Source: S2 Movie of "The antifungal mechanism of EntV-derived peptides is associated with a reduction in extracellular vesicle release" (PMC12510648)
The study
EntV is a 68-amino-acid bacteriocin from Enterococcus faecalis that reduces virulence and biofilm formation of the fungal pathogen Candida albicans without killing it or stopping its growth. The authors use microscopy, transcriptomics and genetics to ask how EntV and shorter peptides derived from it act.

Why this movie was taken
It is part of the basic description of where the peptide goes, using live cells to complement still images of fixed cells. It is a time-lapse of C. albicans strain SC5314 in the yeast form; a companion movie shows hyphae. The cells express adh1-mCherry (red, marks the cells). Full-length EntV68 tagged with FITC (green, reports the peptide) was added at 1 µM. Single panel, two colours merged, Olympus IX-83 microscope. There is no untreated control in the movie. Frame interval, total duration and scale are not given, and no clock or scale bar is visible in the frames supplied.

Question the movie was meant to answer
Where is the labelled peptide relative to live yeast cells, how is its signal distributed, and does this change over time?

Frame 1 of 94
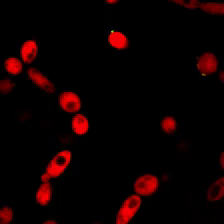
These *Candida albicans* yeast cells grow by budding, each enclosed by a plasma membrane and a wall of chitin, β-glucan and an outer coat of mannoproteins, which any peptide from outside meets first. mCherry, expressed from the strongly active glycolytic ADH1 locus, fills the cytoplasm, and the dark round areas inside many cells are probably vacuoles that exclude it. EntV68, a bacterial peptide known to curb virulence and biofilm formation without killing, carries FITC here, so the movie asks whether it stays in the medium, binds the surface evenly or in patches, or enters.

At this point the cells look intact: they retain cytosolic mCherry and well-defined vacuoles, and a small bud-like cell sits between two larger ones. Differences in mCherry brightness may reflect expression or cell depth. The peptide signal is sparse and confined to the cell edge, with one compact spot on a bright ovoid cell and several small spots along one side of a rounder cell; most cells show none. That suggests patchy association at the wall or membrane, which this resolution cannot separate. Weak FITC inside could be masked by mCherry, and the time since peptide addition is unknown, so this may not be the very start of binding.

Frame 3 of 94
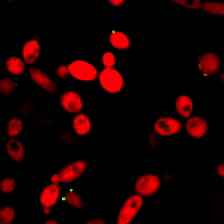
The yeast are settling into the imaged layer while the peptide already bound stays where it was. *C. albicans* yeast cannot swim, so the group of three cells, the pair and the two very bright cells that appear within two frames most likely sank or drifted in. The large buds on those bright cells were probably tipped into view rather than grown this quickly. The same may be true of the small bud emerging below the chained cells, which also pivoted, although growth can't be excluded without a frame interval.

EntV68 remains as discrete spots: the single spot on the ovoid cell and the cluster along one side of the round cell keep their positions, arguing for stable attachment rather than peptide diffusing past. A dim arriving cell comes with two strong spots just outside its cytosol, consistent with wall-bound peptide, or clumps stuck nearby. Most newcomers show no detectable peptide, though intense mCherry could hide weak signal within the brightest cells.

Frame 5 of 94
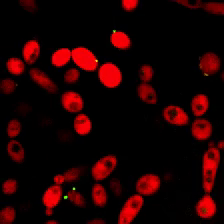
The loosely held yeast are still tumbling through the imaged layer, while EntV68 travels with the cells that carry it. The two spots beside the dim cell shift together with that cell while keeping their spacing, which favours attachment to its wall over debris stuck nearby. The older spots on the ovoid and round cells also persist.

A compact spot becomes clear at the end of a very bright cell, in a single frame. A faint FITC speck had already flanked what is probably the same cell when it first drifted in, still out of focus, and the cell turned just as the spot appeared. The spot therefore more likely rotated into focus than bound just then, though new binding is possible. The large bud on its neighbour drops out of view, supporting tipping rather than growth.

A linked pair of an elongated and a round cell has also drifted in. The round cell shows faint FITC signal over its probable vacuole in both frames where it is visible. That could be internalized peptide, peptide on the overlying wall or autofluorescence, and without an untreated control these can't be told apart.

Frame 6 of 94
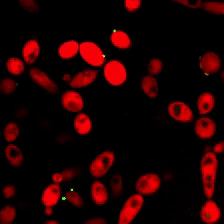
The spot that first appeared on the very bright ovoid cell now passes the test of movement. This cell, its attached partner and the neighbour beside it have all drifted, by slightly different amounts, yet EntV68 stays at the same end of the ovoid cell. That favours firm attachment at the wall or membrane, though it does not show when binding occurred. The paired spots by the dim cell also keep pace with it.

Below the bright cells, a round profile has given way to an elongated cell with a small bud-like body at one end. Growth between consecutive frames is implausible, so a budding cell probably tipped from end-on to side-on, or a different cell drifted in.

The faint FITC over the probable vacuole of the round cell moves with that cell, so stray background is unlikely, but uptake, overlying wall-bound peptide and autofluorescence remain possible. Most other cells still show no detectable peptide, and neither an even coat nor spreading signal has developed.

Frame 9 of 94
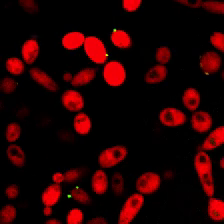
The yeast are still being carried and turned passively, and EntV68 turns with them. The bright ovoid cell has pivoted relative to its attached partner, and its spot swung round by about the same angle, keeping its place on the surface. The paired spots also follow the dim cell with their spacing unchanged, so these deposits are probably anchored rather than exchanging quickly with the medium.

One vacuolated cell fades and then returns at full brightness as its group shifts. This fits movement in depth, not leakage of mCherry, and other cells likewise keep their cytosol.

An elongated cell now moving into view shows faint FITC-channel signal over its probable vacuole, as the round cell below still does. A second case makes a chance overlying spot less likely, but endocytosed peptide and autofluorescence both remain plausible. The vacuole may simply be where weak signal escapes masking by mCherry. Bright surface spots remain confined to a few cells.

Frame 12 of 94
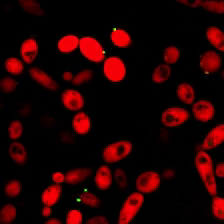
The cells are rocking in depth as well as sideways, and this makes some bound EntV68 seem to come and go. Beside the dim cell, one of the paired spots nearly vanishes for two frames and then returns at its original spacing from its partner, which stays bright throughout. Release and rebinding at the same site is unlikely, so that spot probably rolled out of the focal layer and back. Spot counts at any moment therefore underestimate how many cells carry peptide.

The bright ovoid cell pivots partly back and its spot follows, further supporting attachment. Elsewhere, one elongated cell dims while another brightens, which fits opposite movements in depth better than mCherry loss or a shared fall in signal.

The group of three cells turns by about 20° with its spacing unchanged, so its members are probably joined by incompletely separated walls or adhesins. One of them now shows a large and a small compartment in its probable vacuole. Tilt could reveal a second lobe, so this need not be vacuole fission. Faint FITC-channel signal persists over the two vacuoles noted earlier without clearly strengthening, so uptake remains unresolved.

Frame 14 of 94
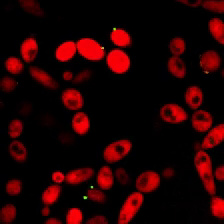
The yeast keep rolling, showing different optical sections of the same interior while bound EntV68 stays put. In the linked pair beside the spotted round cell, the two cells swing around each other and a probable vacuole appears in the upper cell. In the trio, vacuole profiles also sharpen or change shape. Tilt explains this more simply than rapid vacuole remodelling. The large and small compartments noted earlier persist as their cell turns, so they are probably a multilobed vacuole or neighbouring vacuoles.

The bright ovoid cell pivots again with its EntV68 spot at the same end, and the paired spots follow the dim cell at nearly constant spacing.

In the round cell at the lower edge of the group, the faint FITC-channel signal disappears together with the vacuole profile. That coupling fits signal inside the vacuole, but also weak signal visible only where mCherry is excluded, so it does not establish uptake. No new stable deposit or even coat appears.

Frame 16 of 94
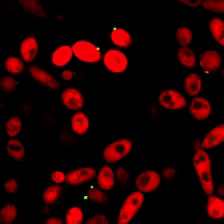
The yeast are held to different degrees: the joined trio and the linked pair both shift toward the round cell bearing EntV68 spots, while that cell and its peptide barely move. The round cell is probably settled or stuck to the substrate, and its neighbours are still carried by slow flow. Within the trio the spacing does not change, as expected of cells that move as one clump. Their approach leaves the round cell's spots in place and puts no visible peptide on the newcomers, so there is no sign of spots passing between nearby cells.

The bright ovoid cell drifts with its attached partner and still carries its spot, and the paired spots beside the dim cell persist too. A very faint speck appears beside the small bud-like cell in the last frame. It is no stronger in FITC than in the other channels, so it is too little to call peptide.

The elongated cell next to that bud-like cell fades almost completely while the bud-like cell stays visible, consistent with tilting out of focus rather than mCherry loss. Faint FITC-channel signal over the elongated right-hand cell's probable vacuole shows no clear increase.

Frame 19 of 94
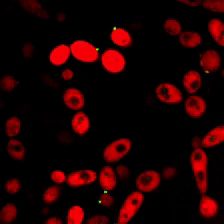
Several loosely settled yeast leave the imaged layer together, while the cells bearing the clearest EntV68 spots stay in view. Three neighbours at the edge of the group keep strong mCherry, then fade or vanish in a single step as nearby cells stay bright. Such a shared loss fits lifting or sinking out of focus rather than lysis.

Growth is also becoming visible. The bud-like cell that sat between two larger ones and the small round cell below the bright cells have each enlarged by half or more in profile since they were first clear, frame by frame and at steady or only modestly rising brightness. Buds or young daughters growing in the presence of peptide explain this better than a drift in focus.

The dim cell carrying paired spots shrinks from an elongated to a small round profile, probably by tipping end-on. Both spots move with it at similar spacing, the left one dimming, and there is no visible transfer to the budding neighbour they approach. The bright ovoid cell keeps its spot. Faint FITC-channel signal is visible over one round cell's probable vacuole, while its upper neighbour's vacuole looks darker. Reduced mCherry masking alone therefore seems insufficient, though uptake and autofluorescence remain possible.

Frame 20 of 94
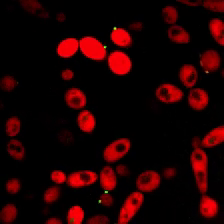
The yeast keep shuffling by different amounts, and bound EntV68 goes where its cell goes. The very bright ovoid cell, its attached partner and the neighbour drift toward the stationary spotted cell above them. The ovoid cell's spot travels the same distance and stays at the same end, though slightly more to the flank after the cell turns, as a small roll would produce. The two spotted surfaces are now closer, yet each cell keeps a single spot, with no visible sharing. The paired spots and the round cell's cluster are essentially unchanged.

In a bright cell at the lower edge, faint FITC-channel signal now appears over a probable vacuole, resembling that in the elongated right-hand cell and the lower chained cell. It probably tilted into focus rather than filling in one frame. Several sharply defined vacuoles elsewhere remain dark, so cells or compartments seem to differ, but uptake still can't be separated from autofluorescence.

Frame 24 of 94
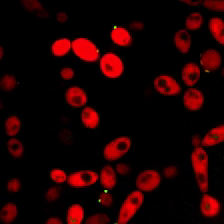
The yeast are rolling, and this changes how bound EntV68 appears. On the very bright ovoid cell, the spot dims and comes to overlap the cell's mCherry over the last few frames as the cell and its neighbours drift back from the spotted cell above. That cell's spot and the brighter of the pair by the dim cell stay strong, so general bleaching or release is unlikely. The ovoid cell's spot probably rolled partly out of focus, though some local loss can't be excluded.

Its very bright neighbour shows a probable vacuole within one frame and keeps it, fitting a change in focal section more than a new organelle. This compartment stays dark, so reduced mCherry masking there reveals no detectable peptide. By contrast, the bright cell at the lower edge now has the strongest FITC-channel signal yet seen over a vacuole, and the lower chained cell at right shows clearer signal as its vacuole comes into better view. Uptake and autofluorescence remain unresolved in both.

The small round cell below the bright cells keeps enlarging, so growth continues alongside the rolling. A small FITC spot also appears by the lower end of an elongated cell at the field's edge, too cut off to assign.

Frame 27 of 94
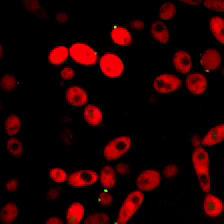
The joined trio beside the spotted round cell swings as one unit: its three cells turn together by about 30° while keeping their spacing, then stop. Incompletely separated walls or adhesins probably hold them, which cytosolic mCherry would not show. The linked pair above also stays together while drifting away, and the spotted round cell remains fixed with its EntV68 cluster.

The bright ovoid cell sinks back with its partner, and its dim spot stays at the same end. The vacuole profile that appeared in its neighbour shrinks almost to nothing, as expected if the focal section is changing.

Faint FITC-channel signal persists over the vacuoles of the elongated and lower chained cells at right, and over the lower cell of the central pair, whose vacuole is in better view. Several large vacuoles remain dark. This cell-to-cell difference could reflect uneven uptake or autofluorescence. No surface coat develops.

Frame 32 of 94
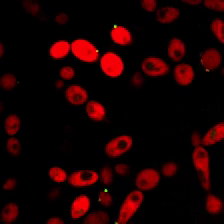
The bright ovoid cell has kept its bound EntV68. Its dim spot sharpens again at the same end as the cell shifts and turns slightly with its partner, so the earlier dimming was most likely a roll out of focus. Complete release followed by rebinding at the same place is much less likely. The round cell's cluster and the upper of the paired spots persist, while the lower one has become faint.

Small cells go on growing. The bud-like cell that once sat between two larger ones now covers more than twice its early profile and the small round cell below the bright cells nearly three times, and another small body has appeared beside the latter and is enlarging. None carries visible peptide.

The joined trio rotates by roughly 15° with its spacing nearly unchanged, and a very dim cell at its outer edge turns with it while coming into view. That cell is probably a fourth member of the clump that had been out of focus. In the lower chained cell, FITC-channel signal fades along with the vacuole profile, while it persists over the elongated cell's vacuole. This fits a changing optical section better than vacuolar release, but uptake remains unresolved. No surface coat forms.

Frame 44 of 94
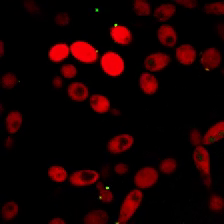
The yeast clump is now shown to hold a fourth cell. The dim outer cell brightens as it comes into focus and shows a probable vacuole, while the cells swing about 30° together with nearly constant spacing, then rock, so they are probably joined and moved by flow.

The dim cell with the paired EntV68 spots now appears to be budding. A small bump arises on its edge early in this interval and enlarges steadily while the cell hardly moves and its spots stay on the mother's side. Tilt could contribute, but the gradual change favours growth.

A compact EntV68-FITC spot appears alone at the end, with no visible cell beside it. It could be free aggregated peptide or peptide on a cell out of focus. If free, some surface spots may be aggregates that stuck to cells, not peptide gathered at wall sites.

The upper vacuole of the tapered chained cell, dark until now, gains faint FITC-channel signal, whereas the bulbous cell below it shows none as it dims. The elongated cell shows two such patches, probably vacuolar lobes. Uptake remains unresolved. A bright cell with similar signal vanishes in one step, more likely lifted away than lysed.

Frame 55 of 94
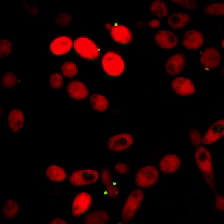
The *C. albicans* cell with the fixed EntV68 spot now shows a small bud-like body beside that spot. It begins as a point early in this interval and swells and brightens gradually while the cell and peptide barely move, so budding is more plausible than a slight roll. If so, bound peptide is not blocking bud emergence there. The body on the peptide-bearing dim cell lengthens too, probably its bud, and another small body emerges between the fixed-spot cell and the clump, beside a nearly invisible parent.

The isolated FITC spot is gone in the next frame, and a dimmer one appears elsewhere in the medium for a single frame. Such passing particles, probably small peptide aggregates, contrast with the persistent cell-bound spots and could seed some of them. One paired spot fades and returns brighter at similar spacing, probably through rolling.

The four-cell clump turns about 40° as one unit, in two quick swings, then steadies. The tapered chained cell's upper vacuole loses its FITC-channel signal but stays open and becomes darker, so that signal does not depend on reduced masking alone. A bright cell appears in one step near the lower edge, probably the one that vanished there before.

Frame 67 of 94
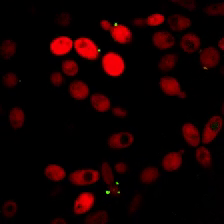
Budding is now the best explanation for the small body beside the fixed EntV68 spot. It enlarges steadily and its centre moves outward while the mother and her spot hardly shift, so bound peptide apparently isn't preventing bud expansion nearby. The bud between that cell and the clump roughly doubles in profile, and the one on the peptide-bearing dim cell lengthens into an elongated cell. Small projections also emerge gradually on the outermost cell of the four-cell clump and on a round cell toward the lower right. They are probably young buds, although tilt remains possible. Without a peptide-free control, growth rates can't be compared.

The dim cell now carries three clear spots. The third was barely detectable before, and it moves in step with the other two as it brightens, while the upper one loses strength. Opposite changes on one cell fit a slow roll or focus shift, though the third may also have gathered more peptide. The other surface spots persist.

A vacuole profile appears and changes shape in the bright ovoid cell, probably through rolling. Several large vacuoles stay dark, while the elongated right-hand cell keeps its FITC-channel signal, so the difference between cells persists but uptake remains unresolved.

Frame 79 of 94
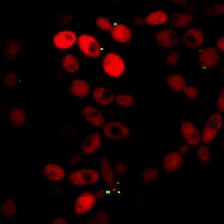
Several *C. albicans* cells are now clearly budding, consistent with earlier work showing that EntV does not stop growth [PMC9562342]. The bud beside the fixed EntV68 spot grows to more than half its mother's length, the two younger buds enlarge gradually and move outward, and the bud beside the clump nears the size of a mature cell. A focus shift alone would not do this. In one time-lapse study, untreated *C. albicans* took about two and a half hours between bud emergences [PMC3958355], so frames are probably a minute or more apart and the spots persist for tens of minutes or longer.

A large, intense FITC aggregate, about half a cell across, appears for three frames, moves more than a cell width between frames, passes near a budding cell and leaves no visible deposit. This strengthens the case that peptide clumps circulate, though contact need not make them stick. The dim cell's strongest deposit now resolves into a doublet, and a weak spot overlies its cytosol as the upper one fades; rolling or further binding could explain this.

Vacuole profiles enlarge in several bright cells, by focus change or genuine vacuole expansion. Most stay dark, while the elongated cell's FITC-channel signal looks weaker.

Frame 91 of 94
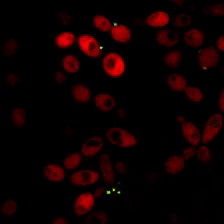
Budding continues with EntV68 still bound. The bud beside the fixed spot approaches its mother's size and shows a probable vacuole, while the peptide stays near the mother-bud junction instead of moving outward with the bud. The other two young buds also enlarge, and a pointed tip on the neighbour of the elongated right-hand cell becomes a small rounded body, probably a new bud.

On the dim cell, the deposit overlying the cytosol brightens as the upper one and the cell's mCherry fade. These opposite changes fit a shift in focus toward peptide on the near or far surface, so this spot need not be internal, though further accumulation can't be excluded.

A large vacuole profile opens gradually in the ovoid cell's very bright neighbour and stays dark, while the elongated cell's mottled FITC-channel signal persists. Two chained cells fade from view, probably tilting out of focus. Even this late, no even surface coat or general cytosolic peptide signal has developed.

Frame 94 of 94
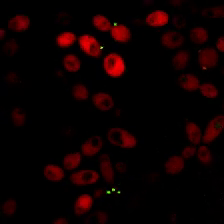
The yeast end the movie still being jostled, with EntV68 held at the same few places. The fixed spot stays at its mother-bud junction, the ovoid cell keeps its spot, and the dim cell's three main deposits hold their spacing even as its mCherry becomes almost invisible. Its weak upper spot vanishes as that focus shifts, so release is not needed to explain the loss.

The small round body beside the elongated right-hand cell, which had been enlarging steadily, vanishes in one step as its parent narrows, leaving a faint tip. Tilting explains the loss best, and the earlier gradual enlargement still favours a bud. Faint FITC-channel signal over that parent's vacuole disappears at the same step, as expected if both left the focal section. The clump's outer cell and its large bud move as one.

The spotted round cell's lower deposit has faded in FITC to less than half its early strength while the other main deposits stay bright. It now looks relatively stronger in the mCherry channel, so autofluorescent material may contribute there, although focus or local loss of FITC is also possible.

Two cells drift in without visible peptide. Binding therefore remains sparse, patchy and persistent, with uptake unproven.

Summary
*Candida albicans* yeast meet EntV68 from outside, first at the mannoprotein-covered glucan-chitin wall and then at the plasma membrane. Peptide-FITC was already present as a few edge spots in frame 1, so initial binding was probably missed. As cells drifted and rolled (frames 3-32), spots moved and turned with them, which indicates firm attachment. The temporary fading of some spots mostly fits rolling out of focus. Loose FITC particles passed through at frames 44, 48 and 68-70, so some deposits may be captured aggregates. A third deposit became clear on the dim cell by frame 67, by further binding or rotation.

Cells grew throughout. Two small cells enlarged about threefold in profile between frames 5 and 55, and further buds followed. From about frame 46, a bud emerged beside one fixed spot and approached its mother's size by frame 91, while the peptide stayed near the junction. The peptide-bearing dim cell probably budded too (frames 33-64). This agrees with earlier work showing that EntV does not stop growth [PMC9562342]. Cells kept their mCherry without obvious lysis, although typical cell brightness fell gradually by about half between frames 9 and 89, which fits bleaching. Times are frame numbers because the interval is unknown.

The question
The movie answers this partly. Detectable EntV68 lies mainly in sparse, compact spots at or just outside the edges of a minority of cells (frames 1, 12, 20, 55 and 94). Spots persist and move with their cells, and no even coat or general cytosolic signal develops. The few changes include the dim cell's extra deposits (frames 67-94) and a slow fading of FITC on the round cell. Wall and membrane can't be separated at this resolution.

Faint FITC-channel signal over some vacuoles (frames 12, 23, 44 and 94) leaves uptake open. Without an untreated control, autofluorescence can't be excluded, and it may contribute to the round cell's deposits. Strong mCherry could hide weak signal, and unknown timing prevents rates.

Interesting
1. One bud emerged beside a pre-existing EntV68 spot, which did not move outward with it (frames 46-94). The peptide may be held by old mother wall, perhaps a chitin-rich bud scar. Confidence in its retention is high, but in a scar link low, from one clear cell. Calcofluor staining and spot mapping across many cells would test this.

2. Some vacuoles show FITC-channel signal while others, equally clear, stay dark (frames 20, 55 and 94), and one gained it and lost it again while staying open (frames 36-48). Uptake or autofluorescence may differ with cell age or metabolic state. Another peptide, FITC-histatin 5, does reach *C. albicans* vacuoles by endocytosis, and those cells survive [PMC2568956]. Confidence in the difference is moderate, and in EntV uptake low. Untreated and free-FITC controls, z-stacks, a vacuole membrane marker and endocytosis mutants would help.

3. Vacuole profiles enlarge in some very bright cells late on (frames 75-94). This could be vacuole expansion under peptide or nutrient stress. However, these cells were saturated in mCherry until their signal fell late in the movie, so fading may simply have uncovered vacuoles already there, and rolling could also contribute. Confidence in real expansion is low. Vacuole volumes measured in 3D, with and without EntV68, would decide.

